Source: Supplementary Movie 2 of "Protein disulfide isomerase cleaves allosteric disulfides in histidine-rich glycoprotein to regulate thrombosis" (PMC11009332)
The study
The authors injure small arteries in the cremaster muscle of living mice with a laser and film clot formation by intravital microscopy. They study two proteins: protein disulfide isomerase (PDI), an enzyme secreted by vascular cells after injury that rearranges disulfide bonds, and histidine-rich glycoprotein (HRG), a plasma protein that can bind heparan sulfate on the vessel lining and coagulation factor XIIa.

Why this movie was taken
To compare HRG at the injury site with and without a PDI inhibitor. Two panels: left, mouse given vehicle (Veh); right, mouse given Rutin (quercetin-3-rutinoside, an inhibitor of PDI, 5 µg/g body weight, infused before injury). Wild-type male mice. Green is an infused Alexa-488-labelled anti-HRG antibody, so it reports HRG; the grey image shows the cremaster arteriole and surrounding tissue. Platelets and fibrin are not labelled. Playback is 16 times the recorded speed; no clock is visible in the frames supplied. Scale bar 30 µm.

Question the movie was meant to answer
Where and when does HRG signal appear after laser injury, if at all, and does it differ between vehicle and Rutin?

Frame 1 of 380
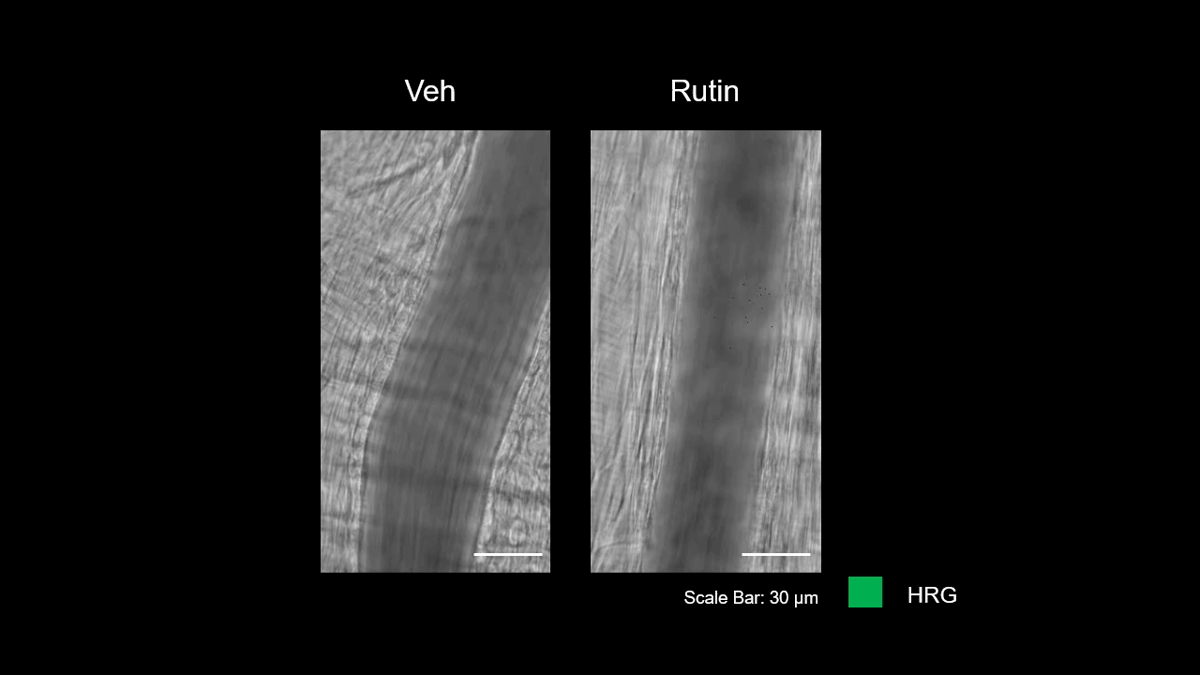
Each panel shows a cremaster arteriole carrying blood through living muscle. Endothelium lines the lumen, smooth muscle wraps it, and connective tissue and muscle fibres lie outside. An intact endothelium keeps blood fluid: it releases nitric oxide and prostacyclin, and its heparan sulfate coat supports antithrombin. HRG circulates in plasma, known from other work to be about micromolar, and is also stored in platelet α-granules. Laser injury activates the endothelium and recruits platelets, and both secrete PDI. The experiment asks whether HRG then gathers at the wound, and whether that depends on PDI activity, which Rutin blocks. Captured HRG could matter because it can bind factor XIIa and restrain contact-pathway coagulation, or compete with antithrombin for heparan sulfate.

Both arterioles now appear to be at rest and open. Haemoglobin darkens the lumens, roughly 40–50 µm wide, and fine lengthwise streaks, clearest in the vehicle vessel, fit red cells moving fast during the exposure. The walls look continuous, with no mass protruding into the blood. Neither vessel shows HRG signal, so HRG is not concentrated on the resting wall above the display threshold; circulating HRG is probably too dilute or subtracted as background. The two mice therefore start from a similar baseline.

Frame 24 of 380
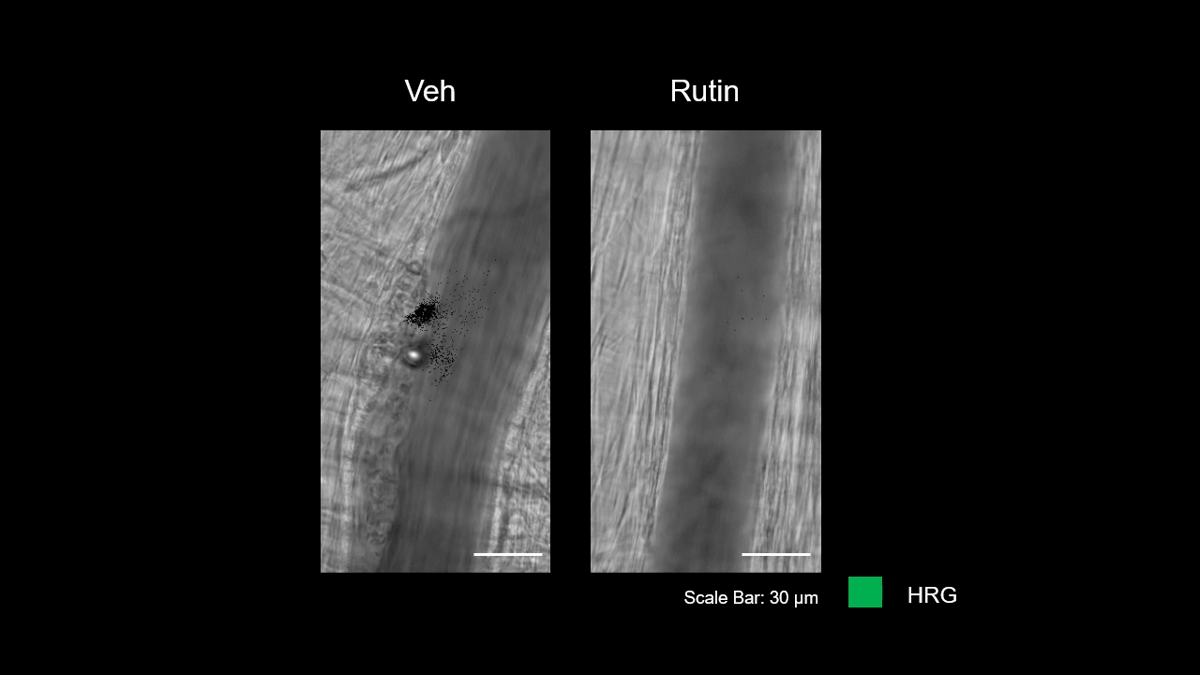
The vehicle arteriole has been injured, and its wall has abruptly begun a haemostatic response. A pale, granular mass now fills a strip of former lumen along one side, up to about 15–20 µm thick and extending well beyond the lesion. Its texture and place inside the old wall line fit platelets adhering and aggregating, though platelets are unlabelled and swollen endothelium or trapped blood cells could contribute. Damaged endothelium probably exposes adhesive matrix and activating signals, including tissue factor and thrombin. Lengthwise streaks persist in the narrowed dark blood column, so the vessel is still open. The bright, round body at the wall could be a laser-generated bubble or a damaged cell.

HRG signal has just crossed the display threshold in two small patches on the blood side of the lesion, about 80–100 µm² in all, where none was present one frame before. Circulating HRG is therefore probably beginning to collect as soon as the wall is damaged, although signal this faint could include laser-induced autofluorescence. The Rutin vessel shows no lesion, so this contrast reflects injury timing, not yet a drug effect.

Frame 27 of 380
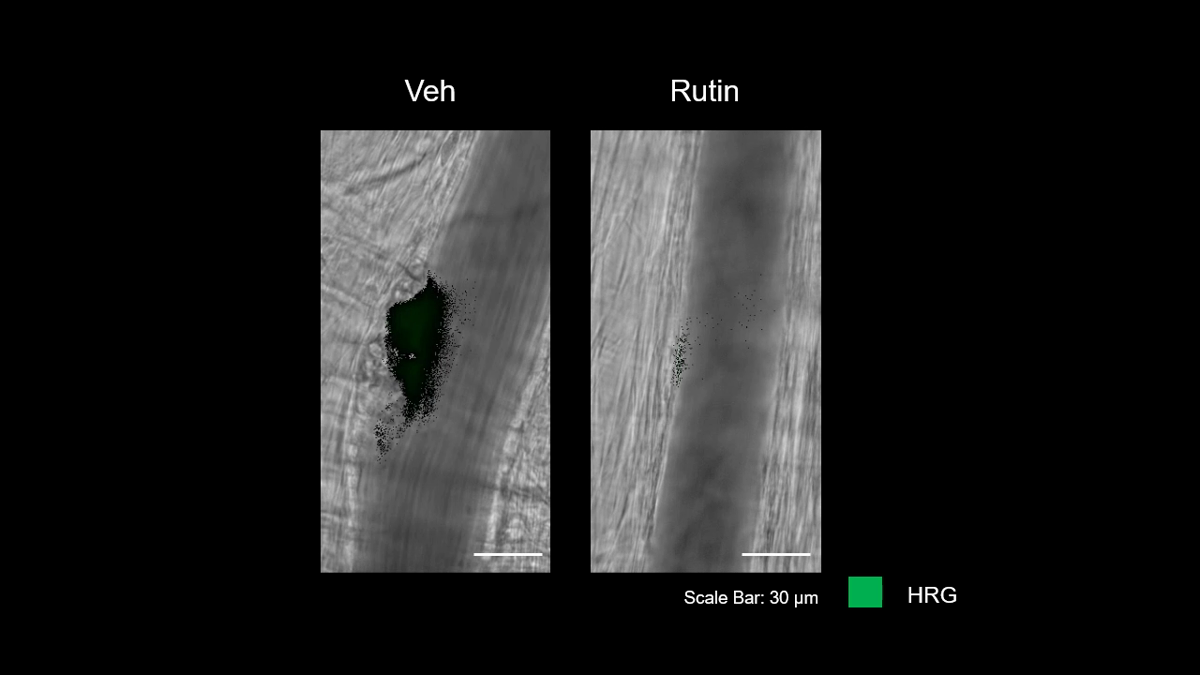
HRG is now gathering at the wounded wall of the vehicle arteriole. The two faint patches beside the lesion have grown and merged into a dim HRG-positive core about 25 by 50 µm, bordered by near-threshold signal toward the blood. Such rapid onset fits capture of circulating HRG on newly exposed heparan sulfate or other ligands, perhaps with release from platelet granules; trapped antibody or tissue autofluorescence could contribute.

The long granular strip was not a stable aggregate, as I had suggested: blood refilled most of it within a frame, leaving granular material mainly near the lesion. Loosely held platelets or blood cells probably washed away, and streaks in the dark lumen show that the vessel remains open.

In the Rutin vessel, a small cluster of near-threshold specks has just appeared along one wall, probably marking its injury, though no lesion is visible in the tissue itself. Because this response is only beginning, its weaker signal does not yet show PDI dependence.

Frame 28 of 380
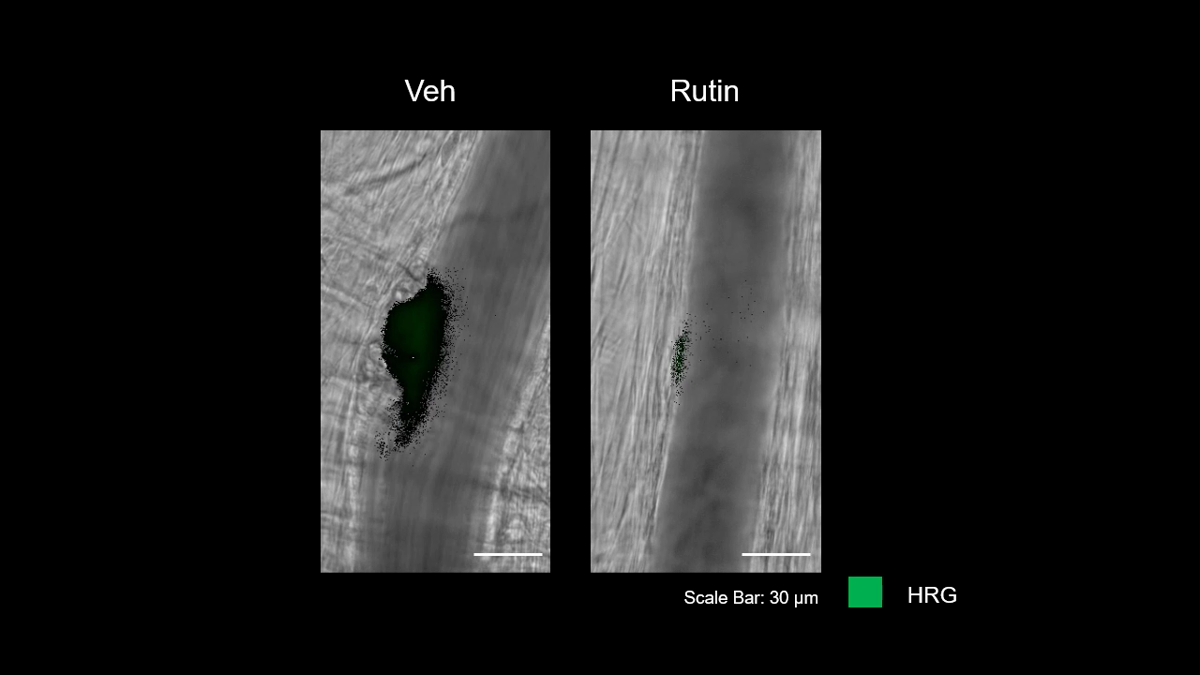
HRG continues to build up at the vehicle wound, mostly by filling in and spreading along the injured wall rather than growing into the blood. The gap between the two original patches has nearly closed, the core is slightly brighter, and its tapered end has lengthened by roughly 10 µm along the wall. The edge facing the lumen has hardly moved. This pattern fits HRG binding to a fixed bed of ligands, such as damaged endothelium, exposed matrix or attached platelets, while flowing blood, still streaked and dark, carries away what is not held. Antibody slowly penetrating the damaged wall could look similar.

In the Rutin vessel, the specks on the wall have become denser and a few now rise clearly above threshold, so some HRG signal is probably appearing despite PDI inhibition, although laser-induced autofluorescence is possible. The scattered specks across its lumen only flicker and do not indicate a clot. The vessel was injured later, so the two signals still cannot be compared at equal age.

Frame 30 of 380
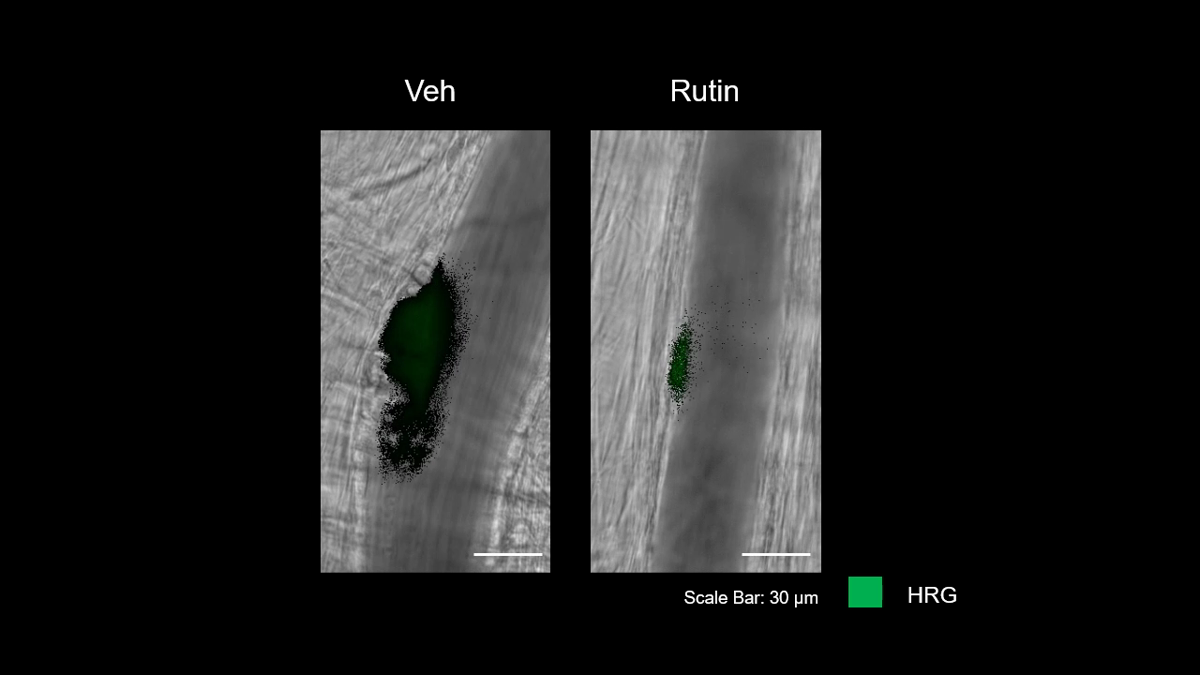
The vehicle wound is holding more HRG over a longer stretch of vessel. Its two original patches are now one continuous, slightly brighter core, and the thin tail has broadened into a patch roughly 25 µm wide, reaching about 10 µm farther along the vessel. That patch is still near threshold and has gaps, so HRG there is probably binding scattered sites, perhaps loosely attached platelets or newly activated endothelium. The lumen-facing edge of the core has shifted only a few micrometres, partly because the tissue moved, and streaked blood still passes beside it.

In the Rutin vessel, the scattered specks have condensed into a clear HRG-positive strip, about 10 by 30 µm, confined to the wall, with no visible mass narrowing the lumen. Its growth over several frames makes autofluorescence from a single laser pulse less likely, though antibody trapping remains possible. PDI inhibition therefore probably does not abolish early HRG capture. The vehicle deposit is larger, but it is also older, and injury size may differ.

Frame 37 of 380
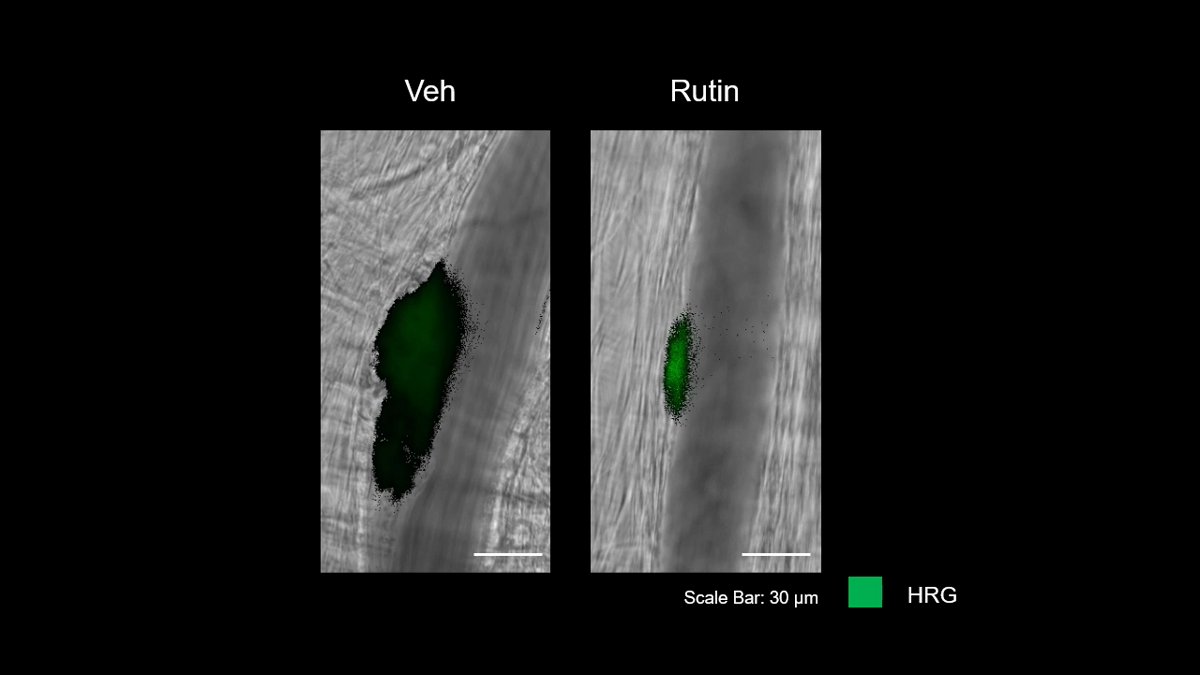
The vehicle wound is consolidating HRG along its wall. The patchy tail has filled into a nearly continuous extension of the core, so HRG-positive material now covers roughly 110 µm of vessel, though the tail remains near threshold. Binding sites there are probably becoming more numerous as platelets attach or endothelium is activated. Beyond the tail, a pale band now separates the wall from the streaked blood column; it could be unlabelled platelets or a local wall contraction, but blood still passes. A few specks at the opposite wall are too weak to score as HRG.

In the Rutin vessel, HRG signal has intensified steadily within a wall-bound strip about 15 by 50 µm, mainly lengthening along the vessel. Its centre looks brighter than the vehicle core, but at equal displayed brightness it is about five times grainier, so a fainter signal is probably being shown at higher gain; brightness cannot be ranked between the vessels. The Rutin lumen has also begun to narrow away from the deposit, from about 38 to 33 µm at one end, which fits smooth muscle contracting after injury, though focus could contribute. PDI inhibition has not prevented local HRG capture here.

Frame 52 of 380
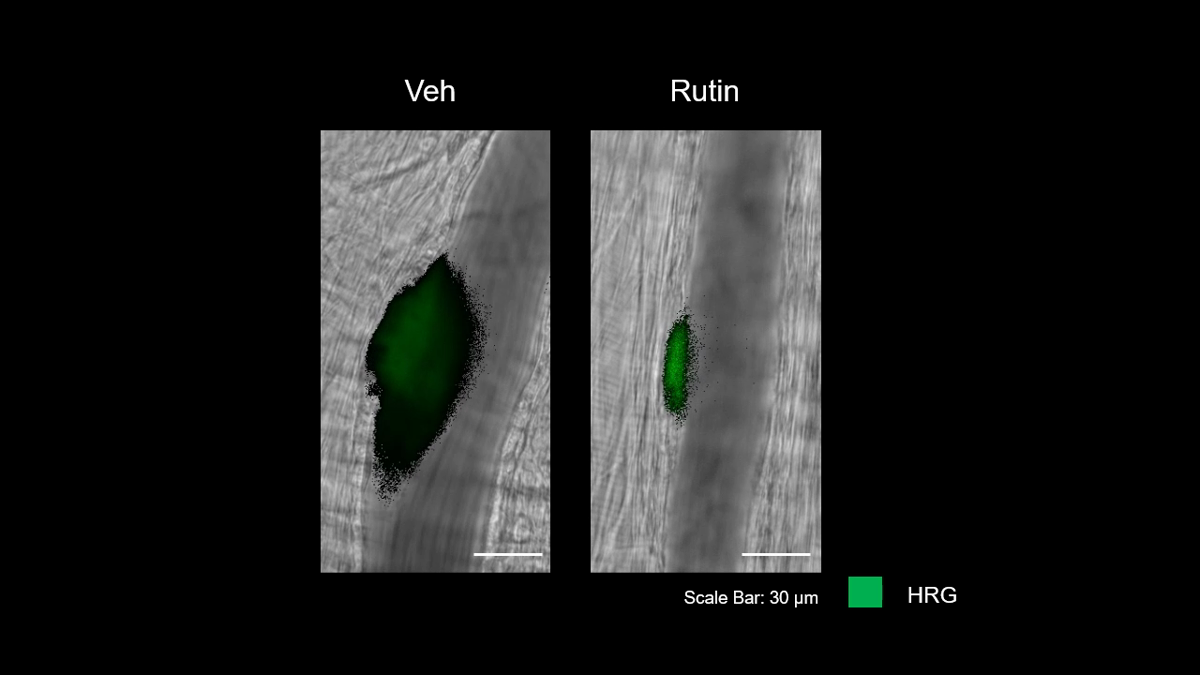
The vehicle wound is now concentrating HRG in its core instead of extending along the vessel. The core has brightened gradually and widened from about 40 to 50 µm, advancing several micrometres toward the blood and slightly into the tissue outside. This departs from the earlier wall-bound spread and fits new binding sites forming as platelets, fibrin or damaged endothelium accumulate, though out-of-focus glow from a brighter core would also push the threshold edge outward.

The far tail has thinned and broken into specks while the part next to the core filled in, so my reading of steady consolidation there was too strong; HRG at the tip is probably weakly held, or its platelets are being shed into flow. Blood still streaks past.

In the Rutin vessel, HRG appears to have levelled off: the strip fluctuates slightly but keeps its size and wall position, with the lumen open. Its ligands may be nearly occupied or no longer increasing. This divergence could reflect PDI inhibition limiting growth of the binding surface, but a smaller injury would do the same.

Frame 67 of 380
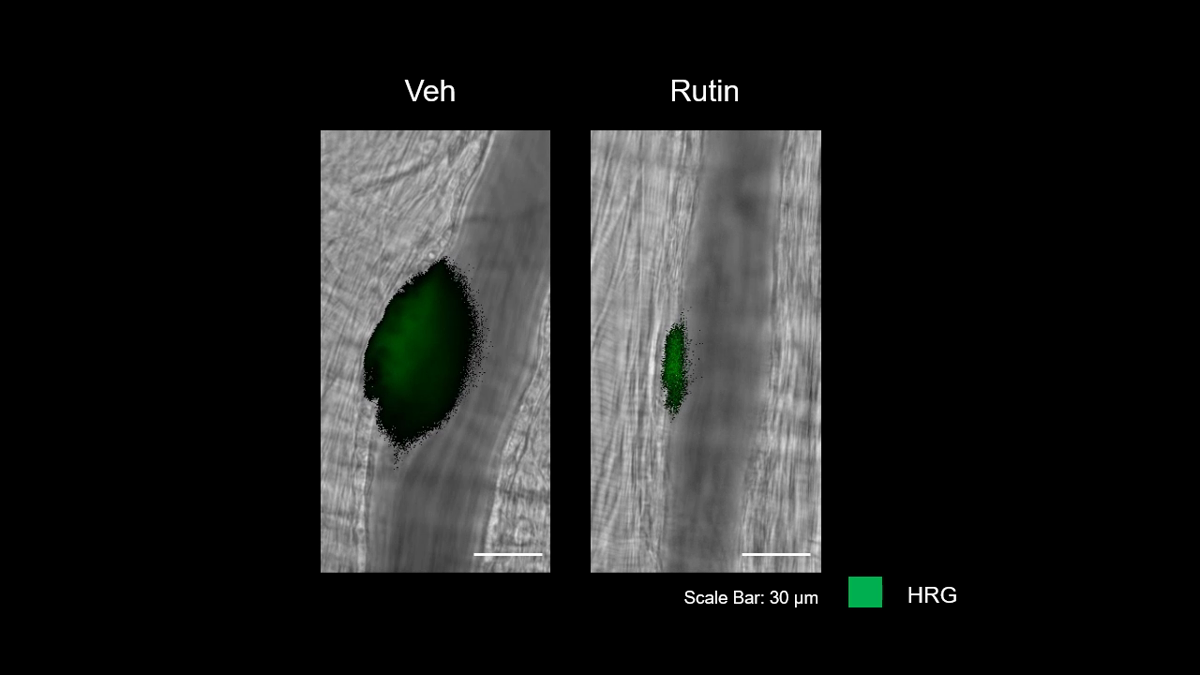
The vehicle wound is keeping HRG in its core while losing it from the downstream-or-upstream tail, whose direction of flow the movie does not reveal. The HRG-positive stretch has shortened from about 108 to 90 µm, mostly early in the interval, and afterwards the tip only fluctuates. The core keeps its width and brightens slightly, and streaked blood still passes beside it. Where the tail withdrew, no obvious mass remains, which fits shedding of loosely attached platelets or release of weakly bound HRG. The core's ligands are probably held more firmly, in packed platelets, fibrin or damaged wall.

In the Rutin vessel, HRG is now declining modestly: the strip has dimmed and shrunk from roughly 50 to 40 µm long. With PDI inhibited, HRG may be retained less stably, but a smaller injury, photobleaching or slight focus drift could also explain it. The lumen beyond the deposit has narrowed further, from about 32 to 28 µm at one end, so the smooth muscle is probably still constricting, though the vessel stays open. Both deposits are losing their edges; only the vehicle has a large core that persists.

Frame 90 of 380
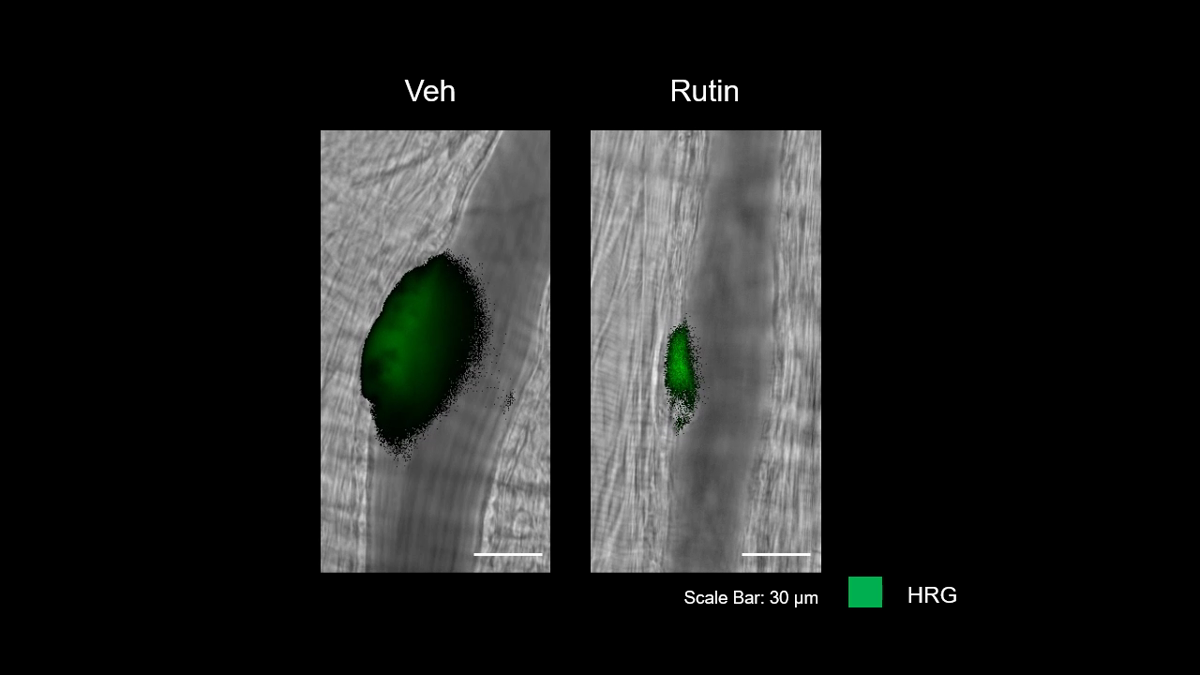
HRG is again accumulating in the Rutin vessel, so the decline I described earlier was not a lasting loss and may have been partly focus drift. The strip first stayed small, then brightened gradually in its centre, widened from about 11 to 14 µm and regained a length near 50 µm. Its new end is porous and close to threshold, which fits HRG occupying scattered sites, while the brighter centre suggests more ligand or tighter packing there. With PDI inhibited, the wall can therefore still recruit HRG, though antibody trapping remains possible. The lumen stays open but constricted, near 26 µm at one end, about two-thirds of its resting width.

The vehicle deposit is still loading HRG although its size is nearly steady. Its brightest part gains about a third while the core widens only a few micrometres toward the blood and its tip fluctuates. HRG is therefore mostly filling sites inside the existing footprint. The brightening is uneven, leaving an HRG-poor pocket on the tissue side, possibly near the original lesion where ligands were destroyed or are inaccessible. Streaked blood still passes. Faint specks at the opposite wall appear only at the end and cannot yet be scored as HRG.

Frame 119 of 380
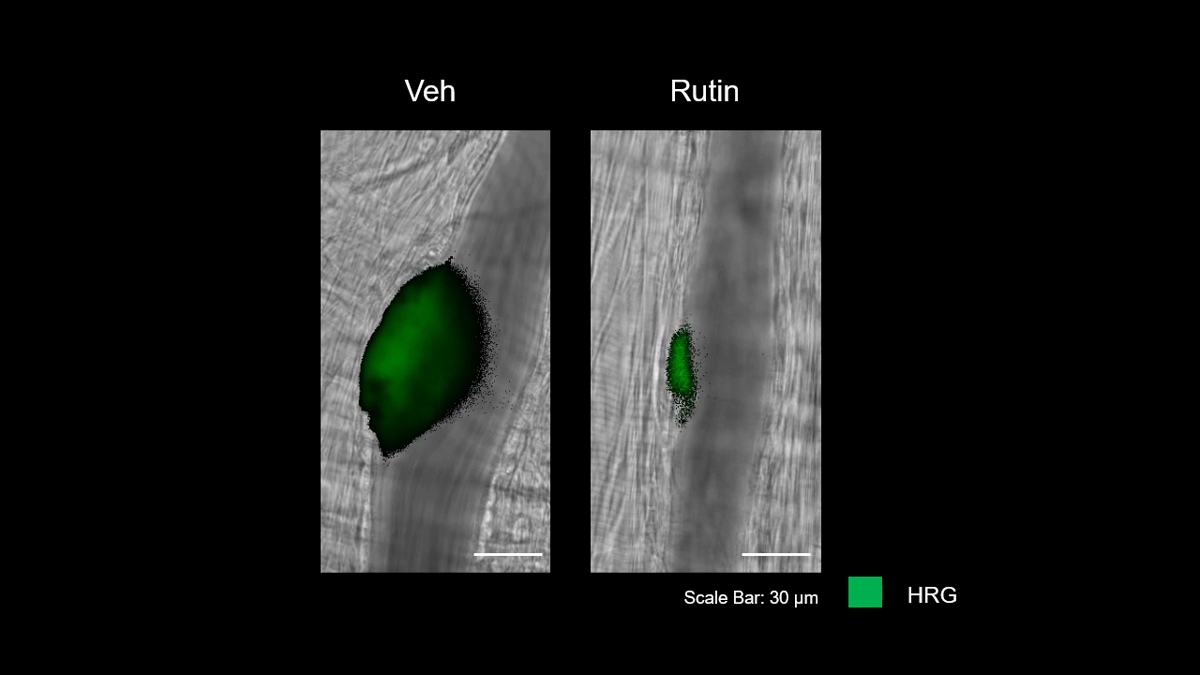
The vehicle wound is packing more HRG into a footprint that has almost stopped growing. The core brightens gradually, most strongly on its tissue side beside the HRG-poor pocket, while the deposit stays about 90 µm long. Its sparse fringe at the tip comes and goes, then gives way to a sharper edge. This fits HRG filling sites inside an existing platelet–fibrin mass or damaged wall, perhaps as that mass compacts and sheds loose material; slow antibody penetration would look similar. Streaked blood still passes. The specks at the opposite wall did not develop, so they show no second HRG deposit.

In the Rutin vessel, the HRG strip brightened briefly, faded and shortened, then partly recovered to about its earlier size. The renewed accumulation I described was therefore probably part of a fluctuation, from reversible binding or small focus shifts. With PDI inhibited, HRG remains at the wall but shows no sustained gain, unlike the vehicle core, although unequal injury size could explain that difference.

